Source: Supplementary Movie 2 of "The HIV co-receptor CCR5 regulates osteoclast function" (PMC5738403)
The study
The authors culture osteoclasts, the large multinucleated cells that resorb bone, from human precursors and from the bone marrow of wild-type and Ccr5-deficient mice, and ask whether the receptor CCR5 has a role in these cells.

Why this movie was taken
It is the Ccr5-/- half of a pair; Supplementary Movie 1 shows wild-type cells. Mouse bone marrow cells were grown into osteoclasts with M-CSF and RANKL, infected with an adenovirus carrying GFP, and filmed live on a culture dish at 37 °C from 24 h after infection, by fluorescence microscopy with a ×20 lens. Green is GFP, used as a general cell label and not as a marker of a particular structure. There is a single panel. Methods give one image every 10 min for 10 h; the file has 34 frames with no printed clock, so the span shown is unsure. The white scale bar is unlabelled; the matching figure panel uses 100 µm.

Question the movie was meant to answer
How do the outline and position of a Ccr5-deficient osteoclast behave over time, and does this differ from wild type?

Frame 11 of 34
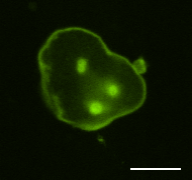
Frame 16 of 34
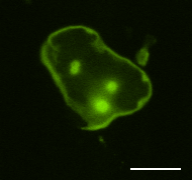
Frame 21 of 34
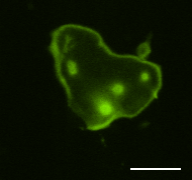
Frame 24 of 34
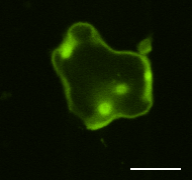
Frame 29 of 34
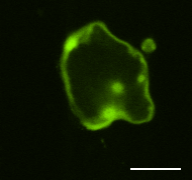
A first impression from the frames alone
Abrupt capture of a spindle-shaped body that brightens and becomes an internal spot, probably fusion with an unlabelled or weakly labelled cell. Seen in frames: nothing comparably bright is near the flank at frame 18. At 19 a bright spindle with a long process lies along it. At 20 a compact spot is inside the rim and the process is left as a shrinking spur. The spot is smaller than the old masses, as expected for a single nucleus. Inference: the osteoclast's GFP filled the partner through a fusion pore. A faint body above the neighbour at frame 16 could be the partner, but that link is a guess. Engulfment, or a GFP-positive cell settling from the medium, remains possible. It would show fusion of a mature osteoclast without CCR5 within about one frame.

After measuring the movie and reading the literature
A dim cell joins a bone-eating giant cell
In one event, a bright spindle appeared against a green-labelled, CCR5-lacking osteoclast within one frame (about 10 minutes) and became a new nucleus-like spot inside it, most likely because a very dim small cell fused with it.

Osteoclasts grow by fusing with smaller precursors. In this film of one CCR5-deficient mouse osteoclast filled with GFP, something joins its right flank between frames 18 and 20. Printed panel times show that one frame is 10 minutes.

The limits come first. This is one event in one cell. There is no phase image, membrane marker or nuclear marker, so fusion cannot be proved. A test of whether the osteoclast supplied the light was inconclusive: the site gained 20,000 counts at frame 19, but the rest of the field lost only 8,800, close to its usual fluctuation, and the total rose by 1.4 of its usual deviations. An earlier version that looked balanced depended on the mask and is withdrawn.

The event itself is real. Outside the cell edge the site is near background through frame 18 and jumps about fivefold at frame 19; the tip process goes from background to 50 counts. It is the largest sudden appearance outside a cell in this movie or the wild-type GFP movie. One frame later there is a compact spot inside the rim, narrower than the main older masses, which all remain. It can be followed to the last frame without lasting dimming, and the 42 µm process shortens into the rim.

Fusion with a very dim cell is the best reading, at about 75%. One frame before the flash a faint haze lies along exactly that stretch of edge, absent there in the ten preceding frames and from the adjacent arc; similar haze occurs elsewhere, so it is suggestive only. Total light shows no lasting step of the size the body carries, though per-frame brightness normalisation could hide one. A bright newcomer remains possible, but none was in view or hovering defocused beside the flank. Engulfment fits poorly, because body and process were bright while outside and the spot did not fade. Rim folding is unlikely, because a spot was added.

The paper prints before and after images of this cell in Fig. 3a but discusses outline motion only. It reports that Ccr5-/- cells form multinucleated, larger osteoclasts, so fusion without CCR5 is expected. Mature osteoclasts fusing with mononuclear cells were filmed before (also 20, 37), and fusion in minutes is described. What is left as new is a single probable live example in a Ccr5-/- cell. It gives no rate and no genotype comparison: wild-type Movie 1 shows none, but detection there is poor, and Movies 5 and 6 show only tracked dots.

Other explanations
(a) An already bright GFP cell arrived between frames, then fused or settled, about 0.14. For: 10 min gap; total light rises 11.2k at frame 19 (1.4 sd) and the rest does not clearly lose light. Against: nothing bright is in the field at frame 18 except the neighbour; exterior light beside the flank at frame 18 (760) is within the 496-906 of frames 14-17, so no bright defocused cell hovered there; no lasting step in total; haze already at the site. Part of this rival would still be fusion.
(b) Engulfment, about 0.07. For: compact round spot; osteoclasts are phagocytes. Against: body and process are bright while still outside; the process shortens into the rim; the spot does not fade although GFP dims in acid (established knowledge). No membrane marker, so not excluded.
(c) The rim folding onto one of the cell's own nuclei, about 0.03. For: bright rim-plus-nucleus bands at frames 1-3 and 23-25. Against: all older masses remain and one spot is added; the spindle lies outside the previous rim.
(d) Splice or display artefact, below 0.01: no global jump.

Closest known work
Nearest: PMC3349023 (opened), live imaging of mouse bone-marrow osteoclasts; mononuclear cells fuse with multinucleated ones. Same event and cell type. Left as new: one probable live example in a Ccr5-/- cell, with a GFP readout.
PMC6221100 (opened): human time-lapse; 45% broad contact, 43% phagocytic-cup and 6.7% tube fusions.
PMC7554939 (opened): review; collided cells can fuse in a few minutes; content transfer described.
PMC13661916 (opened): two-dye human cultures filmed about every 10 min, precursors fusing with established osteoclasts.
PMC12558046 (opened): tube contact to fused cytoplasm within 90 min.
PMC6033910 (opened): Cre reporter of osteoclast fusion.
PMC4048669 (opened): fusion partners differ in maturity.
PMC5738403 (source, opened): multinucleated Ccr5-/- osteoclasts exist. My searches found no live fusion event in CCR5-null osteoclasts; this covers open titles and abstracts only.

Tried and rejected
Light balance: the first version seemed to show the rest of the cell losing what the site gained; repeated with all pixels and placebo frames, the loss is not significant, so it is withdrawn as support for the osteoclast being the donor. Neighbour as brightness reference: segmentation failed, and in a fixed box it drifts upward as cells move. Whole-contour haze statistic: not specific. Frame-16 body as partner: dropped. Wild-type counterpart: only filament and lamella movements. Movies 5 and 6: dots only. Effect on the published deformation index: not measured.

